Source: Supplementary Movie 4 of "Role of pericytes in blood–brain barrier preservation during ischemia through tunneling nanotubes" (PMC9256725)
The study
The authors co-culture human brain pericytes or brain endothelial cells with human astrocytes, film them live, and ask whether and how these cells exchange organelles, in normal conditions and after stress.

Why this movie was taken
It belongs to the basic description of untreated pericyte-astrocyte co-cultures (Movies 3-7, filmed between about 1 and 24 h after seeding; the exact hour for this one is not given). Before mixing, pericytes were stained with MitoTracker Deep Red, which labels mitochondria with a membrane potential (red), and astrocytes with the plasma membrane dye CellMask Orange (shown in blue). Single panel, live widefield fluorescence, low light. The blue channel is visible in the first frame but not in the last; the paper does not explain this. The printed clock appears to be h:min:s and runs from 0 to about 28.5 min, about 8 s per frame if evenly spaced. No scale bar is visible in the frames checked.

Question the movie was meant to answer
How do labelled pericyte mitochondria behave over time, and where are they relative to the astrocytes?

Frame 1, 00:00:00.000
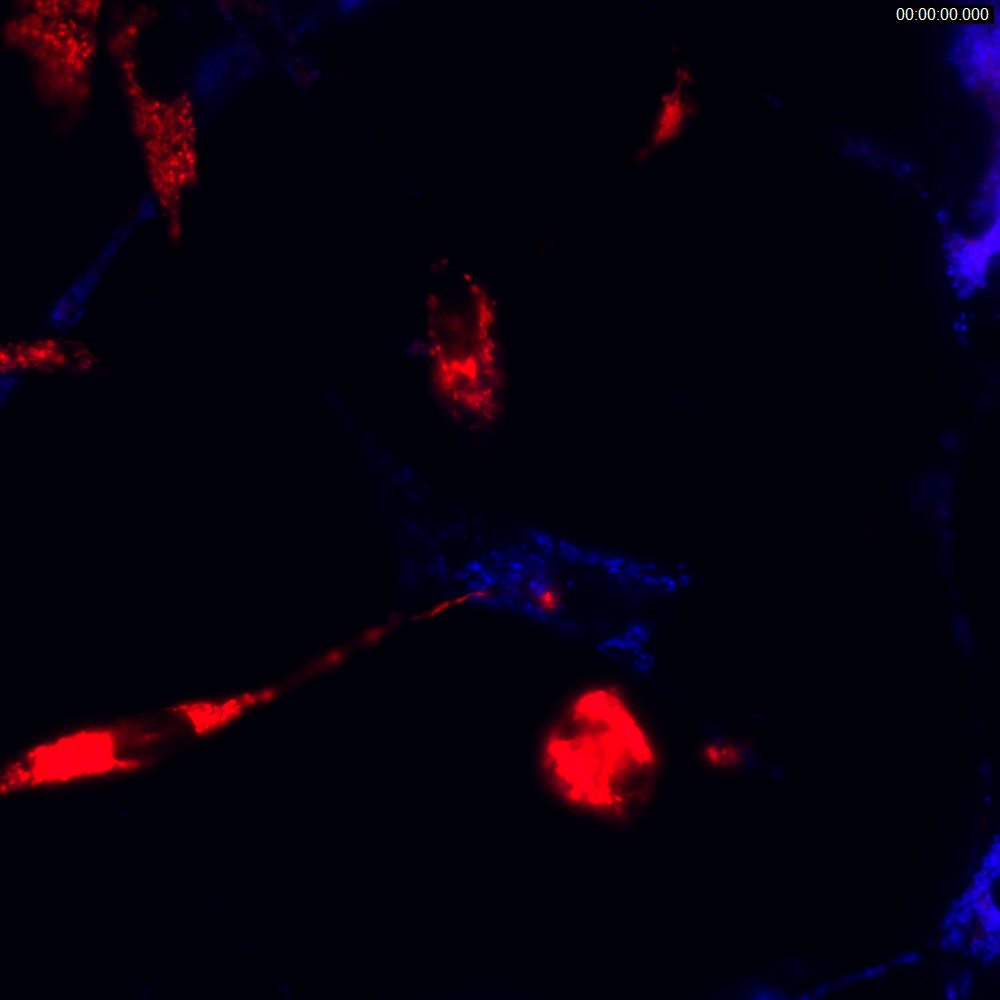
In the brain's small vessels, pericytes sit on the capillary wall and astrocytes wrap it with endfeet, so the two cell types are close neighbours; here they share a flat dish without that geometry. Pericyte mitochondria accumulate MitoTracker because their inner membranes are polarised, and in most cells they travel along microtubules on kinesin and dynein motors. The experiment asks whether such traffic also reaches, or crosses into, astrocytes, for instance through thin membrane bridges like the tunnelling nanotubes known from other cells.

The pericytes start with polarised mitochondria, and their shapes differ: some are spread with a grainy network, while one is compact and intensely labelled, perhaps poorly spread, dividing or stressed. One elongated pericyte, its mitochondria packed on either side of a dim gap that is probably the nucleus, extends a long, thinning process to the edge of an astrocyte. Mitochondria lie along it as separate swellings, then as a thin thread near the tip. The astrocyte's CellMask is largely punctate, probably because much of the dye has been endocytosed.

A separate MitoTracker-positive body already overlaps this astrocyte. It could be a transferred mitochondrion, a pericyte fragment or leaked dye, and widefield imaging cannot tell inside from above or below.

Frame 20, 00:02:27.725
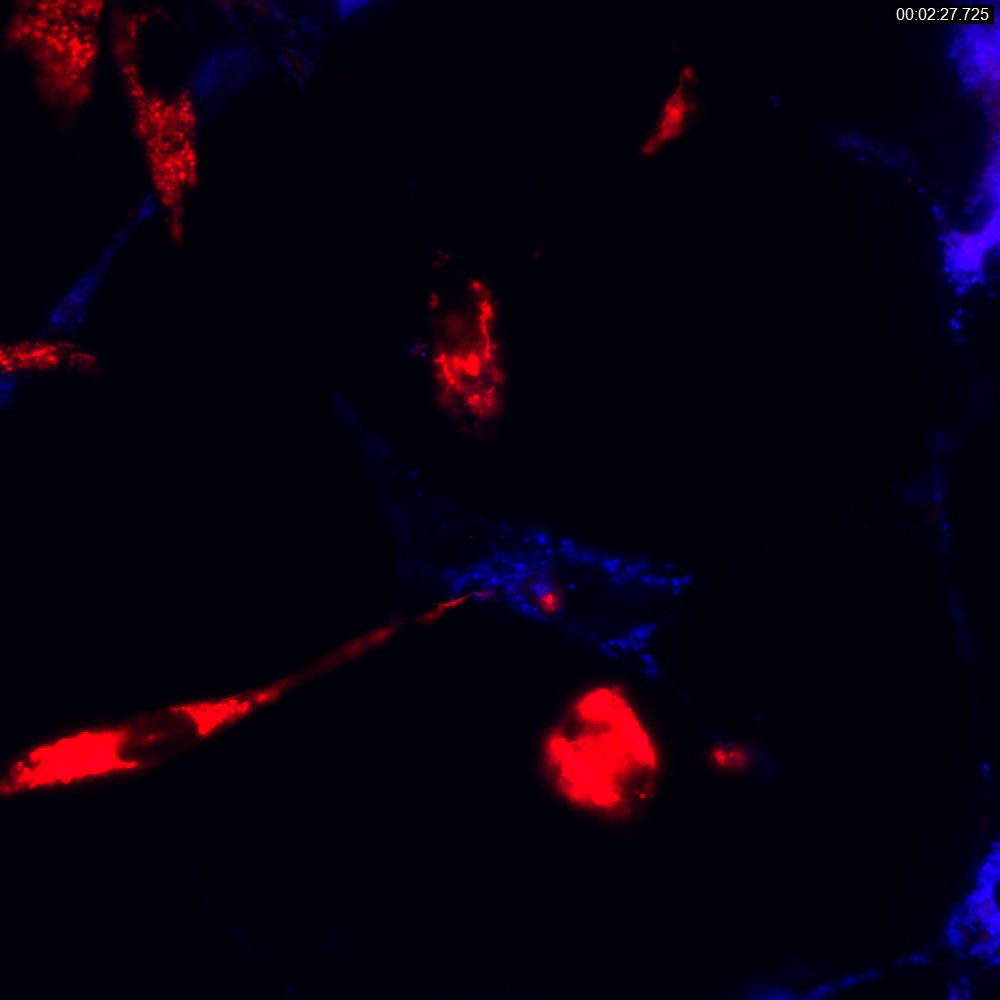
The elongated pericyte moves mitochondria along its process toward the astrocyte while the tip stays at the astrocyte's edge without visibly advancing. Between about 0:30 and 2:05 the swelling in mid-process creeps forward by roughly a third of the rounded pericyte's width and closes up on the swelling ahead of it, which also edges forward, so the separate swellings become a longer, more continuous stretch of MitoTracker signal. Mitochondria are probably being carried outward along microtubules, slowly for a motor-driven run, with or without fusion. The packed mitochondria and the dim gap between them hardly shift, so the cell body has not clearly begun to move.

No mitochondrion is seen crossing into the astrocyte, and a weak stretch still separates the tip thread from the signal behind it. The separate body over the astrocyte hardly moves, which argues against free-floating debris but fits something either internalised or stuck to the surface. The strands in the pericyte above this astrocyte look thicker, but every cell brightens by up to about a tenth during the interval, so this is weak evidence for remodelling there.

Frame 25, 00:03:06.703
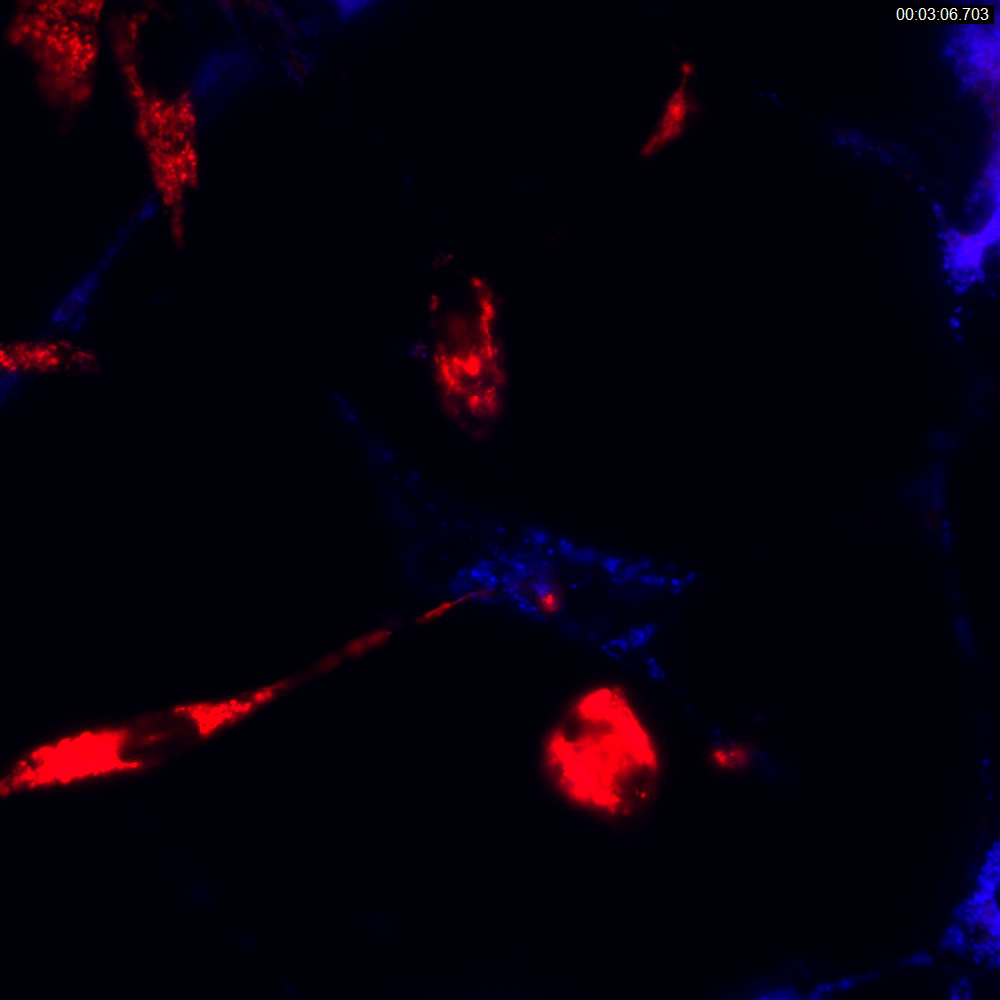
The elongated pericyte keeps rearranging mitochondria within its process, but it passes none visibly to the astrocyte. The more continuous MitoTracker stretch along the middle resolves again into short, elongated segments with dim gaps, which gives no support for lasting fusion. The leading swelling slips slightly back toward the cell body, ending the outward creep of the first two minutes. Separate mitochondria probably shuttle short distances along microtubules, overlapping and then spacing out. The whole field also dims by about a tenth at the start of this interval, which makes weak links between segments harder to see.

The tip thread stays at the astrocyte's edge, with the gap behind it still open, so this interval shows no steady delivery toward the contact. The packed mitochondria around the presumed nucleus barely shift, giving no sign of the cell body moving forward.

Within the astrocyte, some CellMask puncta change position while the MitoTracker-positive body stays put. That fits endosomes moving around a held object, though whether it is inside or on the surface remains unresolved.

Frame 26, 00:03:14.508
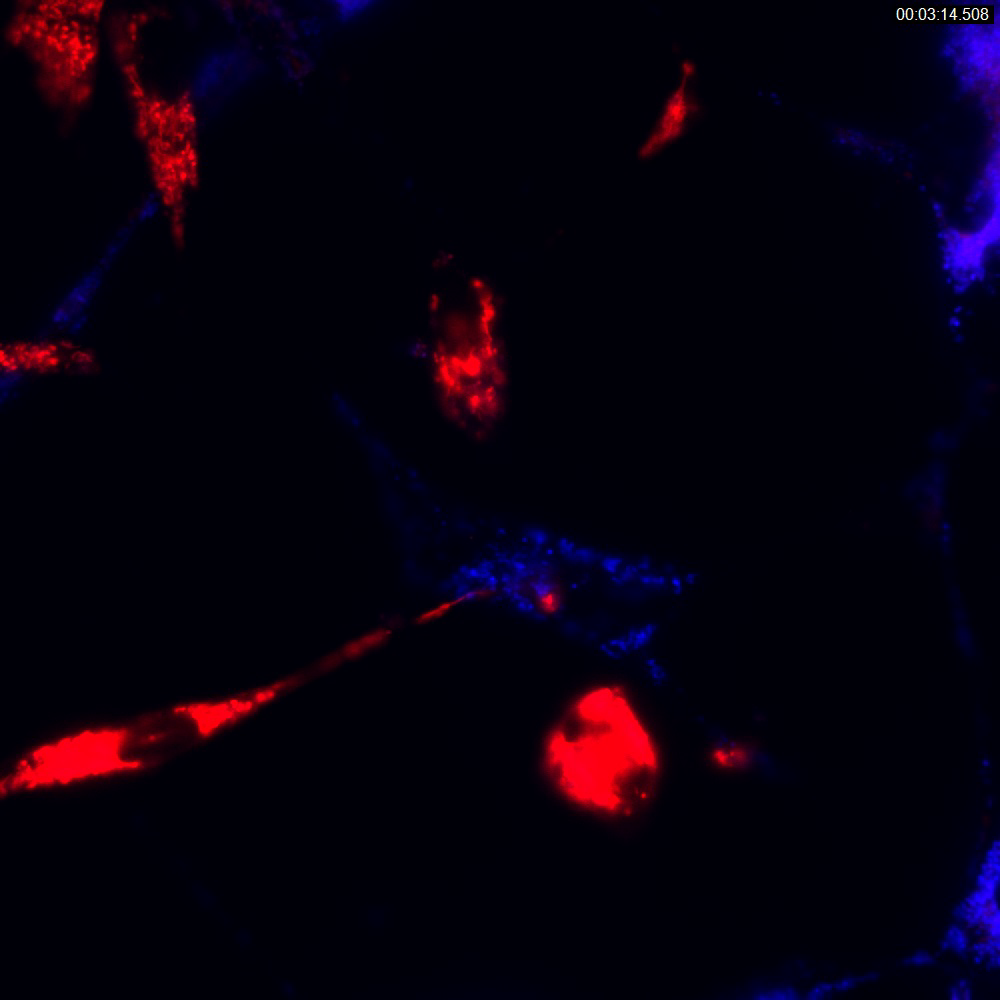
The pericyte process changes little in these 8 s, and it still delivers nothing visible to the astrocyte. Along the middle of the process, the dim gap between two mitochondrial segments looks filled, leaving a smoother MitoTracker stretch. Every cell, and the astrocytes' CellMask as well, brightens by about a tenth or more in this one step and fine structure is slightly softened everywhere, so the filling is more likely a change in the image than mitochondria sliding together. Motor-driven mitochondria commonly move at a few tenths of a micrometre per second or faster, so a short slide could close such a gap, but nothing here requires one. My earlier reading of shuttling rests on the shifted swelling and not on this gap.

Near the contact, the tip of the mitochondrial thread stays in place and the weak stretch behind it remains. The process is probably held steady at the astrocyte's edge. The MitoTracker-positive body over the astrocyte also stays put, so no link between it and the tip appears.

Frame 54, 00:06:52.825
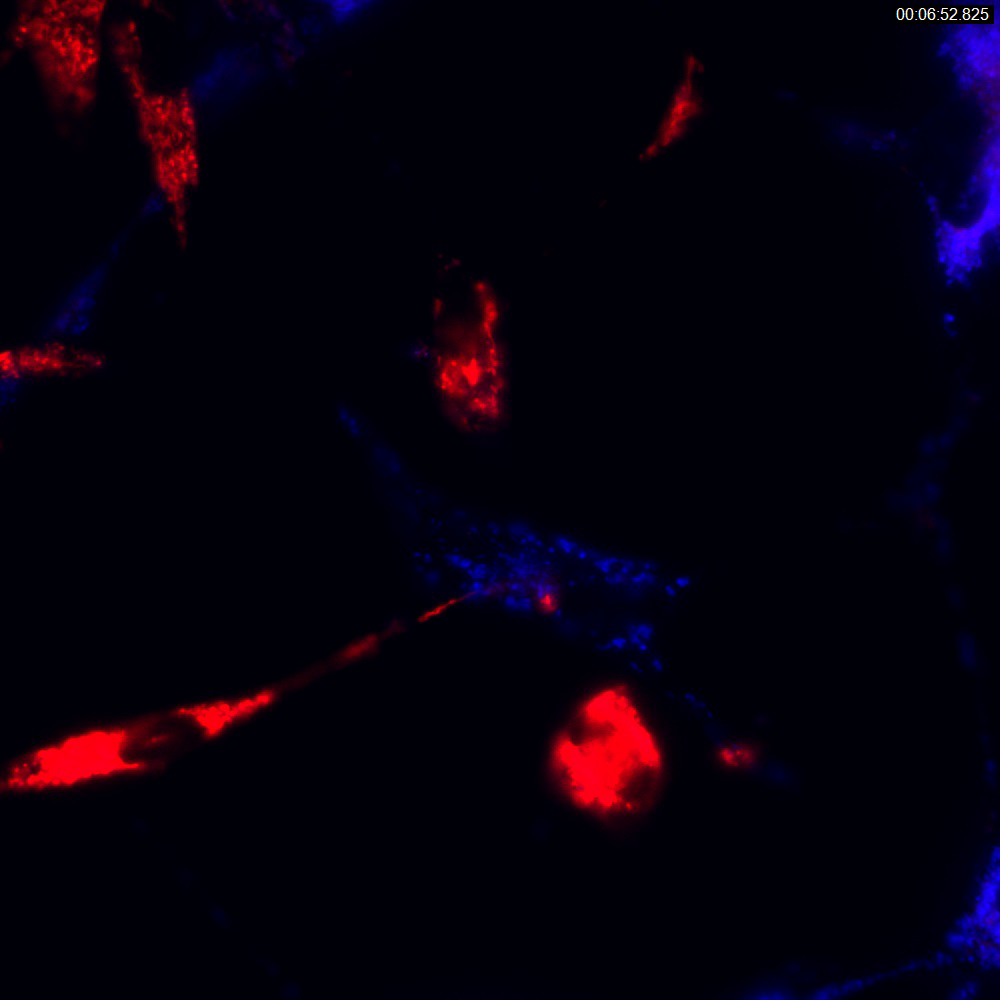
The elongated pericyte now gathers mitochondria in mid-process and moves them slightly back toward its cell body, opposite to delivery toward the astrocyte. The smooth MitoTracker stretch first draws into a compact swelling, then creeps backward over minutes, leaving dim gaps on either side. It moves much more slowly than typical motor-driven runs, so the mitochondria are probably tethered or pulled both ways by kinesin and dynein. Final blurring may reflect defocus, but the backward shift outlasts it.

The process keeps its contact, and the brightest thread near the tip stays separate from the swelling. A very faint MitoTracker trace now seems to continue past the thread over the astrocyte's edge. It could be a fine pericyte extension or diffuse dye, and nothing shows that it enters the astrocyte or joins the stationary body there.

CellMask puncta now appear in the part of the astrocyte facing the pericyte, probably endosomes redistributing, yet the MitoTracker body does not follow them. It is probably anchored, inside or outside.

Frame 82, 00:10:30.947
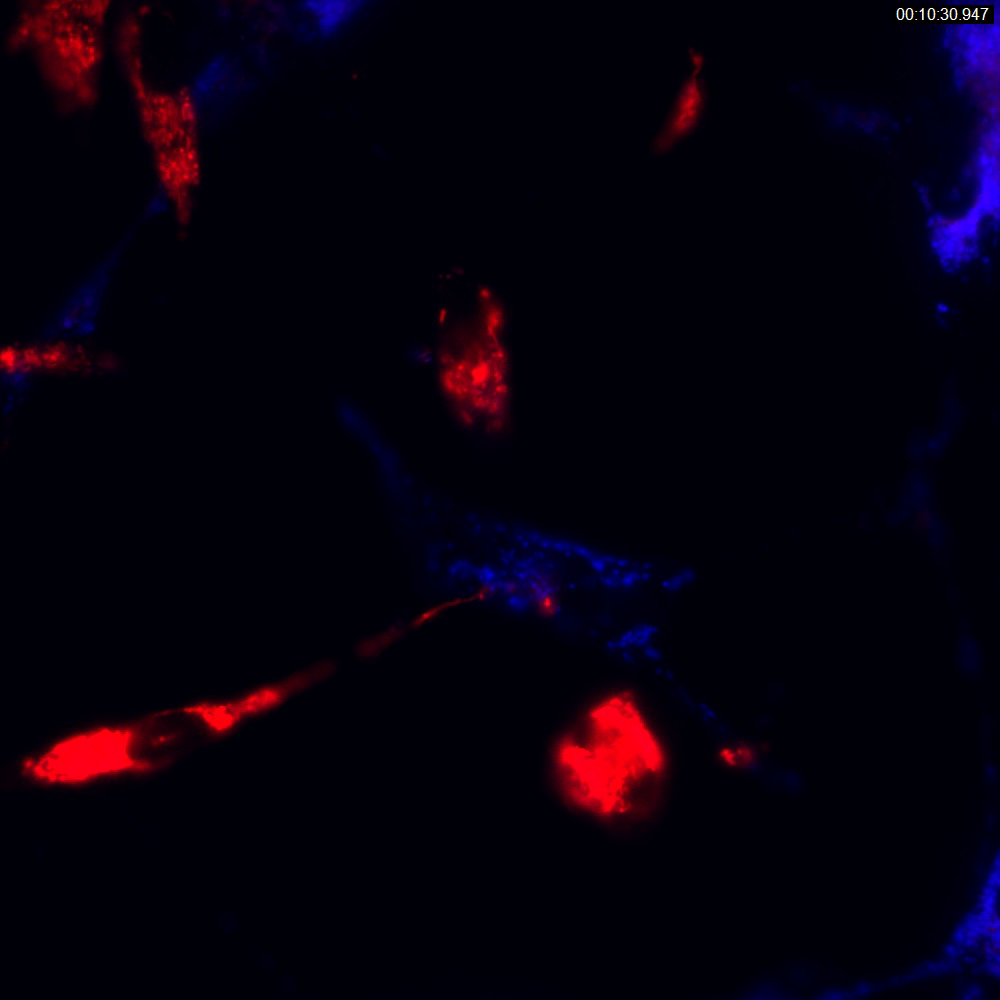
The elongated pericyte now moves mitochondria both ways within its process. The mid-process swelling first lengthens and then splits, its leading part creeping toward the astrocyte while the trailing part moves back toward the cell body and leaves a widening dark gap. My earlier idea of net backward movement therefore holds for only part of this pool. Opposing kinesin and dynein pulls probably separated the mitochondria, but fission cannot be told from two overlapping mitochondria sliding apart.

At the contact, the faint trace beyond the thread has resolved into a thin, continuous MitoTracker line ending in a small punctum at the astrocyte's margin, and this lasts about two minutes. That favours a fine pericyte extension holding a mitochondrion over diffuse dye, though better focus may help. The stationary body beyond it stays separate, so transfer is still not shown.

The mitochondria behind the presumed nucleus shift forward, again suggesting that the rear retracts while the tip holds.

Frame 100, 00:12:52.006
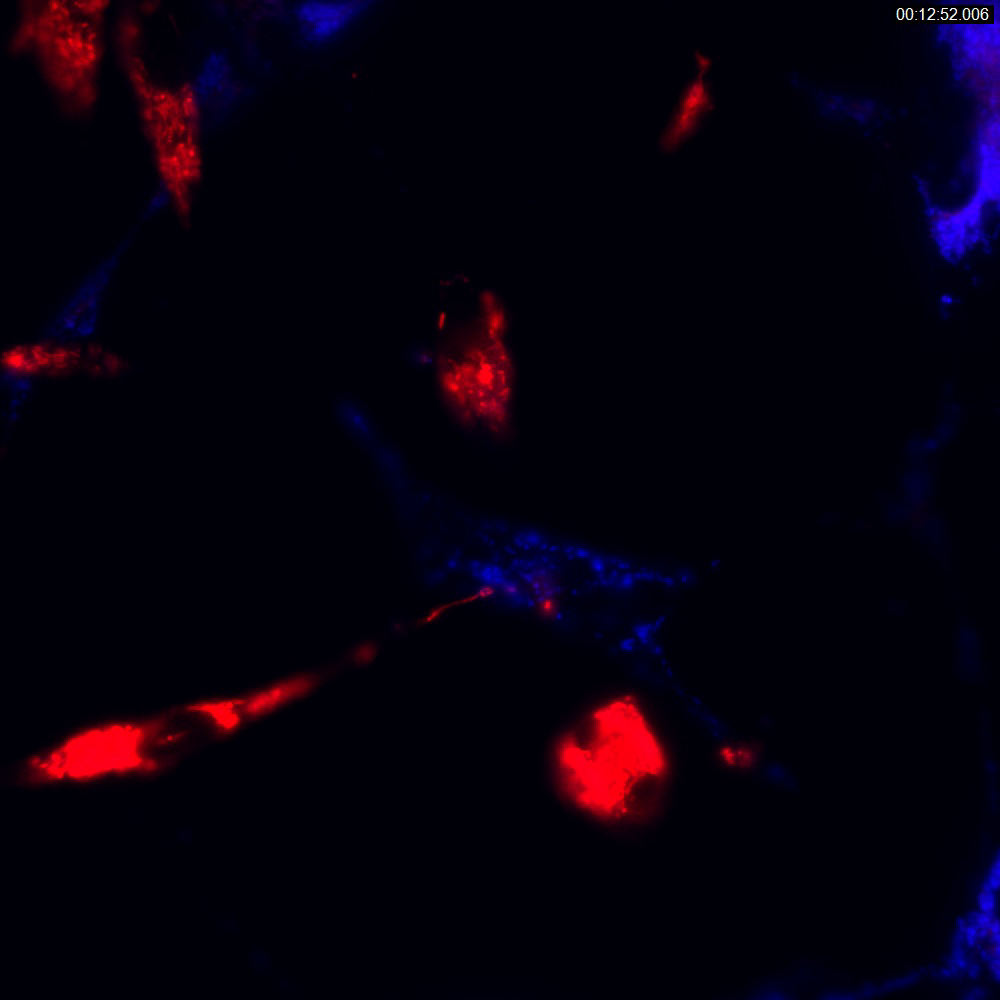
The elongated pericyte moves its cell body toward the astrocyte while its tip stays put, so the process between them shortens. The packed mitochondria behind the presumed nucleus and the cluster in front of it creep forward together. Neighbouring cells barely shift, so stage drift is unlikely. This strengthens the idea of rear retraction behind an anchored tip, probably powered by actomyosin. At the same time the cluster ahead of the nucleus spreads forward into the base of the process, closing the dark gap that had opened there, so mitochondria are also supplied outward from the cell body.

Further along, the leading mitochondrial segment rounds up into a compact swelling, and its front withdraws from the tip thread, so its earlier creep toward the astrocyte was not sustained delivery. Its mitochondria may have lost tension along their microtubules and condensed.

The fine MitoTracker thread persists, and the punctum at its end looks slightly larger where it meets the astrocyte's CellMask. A second, separate spot resolves just beyond it. The pericyte probably keeps a mitochondrion at this contact, but widefield overlap cannot show entry. The body over the astrocyte stays in place, so transfer remains unshown.

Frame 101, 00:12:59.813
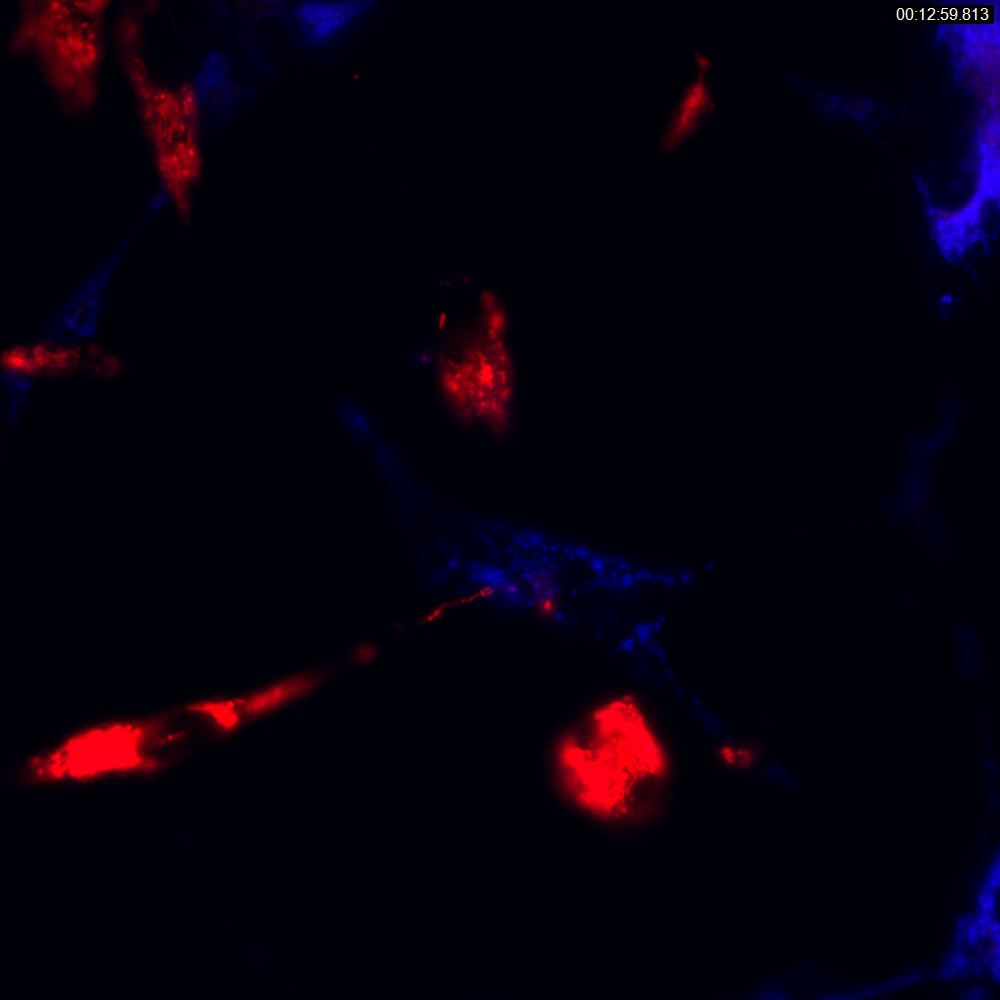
The elongated pericyte holds its position over these 8 s and passes no mitochondrion visibly to the astrocyte. The forward movement of its cell body is too slow to register in this time, and the compact swelling and the weak stretch ahead of it stay in place.

At the contact, the MitoTracker punctum looks less like a solid dot than a tiny loop with a dimmer centre, so the enlargement I described earlier may be a mitochondrion curling at its end rather than more material arriving. The whole field dims by about a tenth in this step, which makes the centre easier to see, so the loop need not have formed now, and it is close to the resolution limit. The thread is sharp while the process behind it is blurred, so the two probably lie at different heights, and part of the gap between them may be out of focus rather than empty of mitochondria.

A faint spot with both MitoTracker and CellMask signal sits between the loop and the stationary body in both frames. It could be a pericyte fragment, an endosome carrying both dyes or simple overlap, and it does not show transfer.

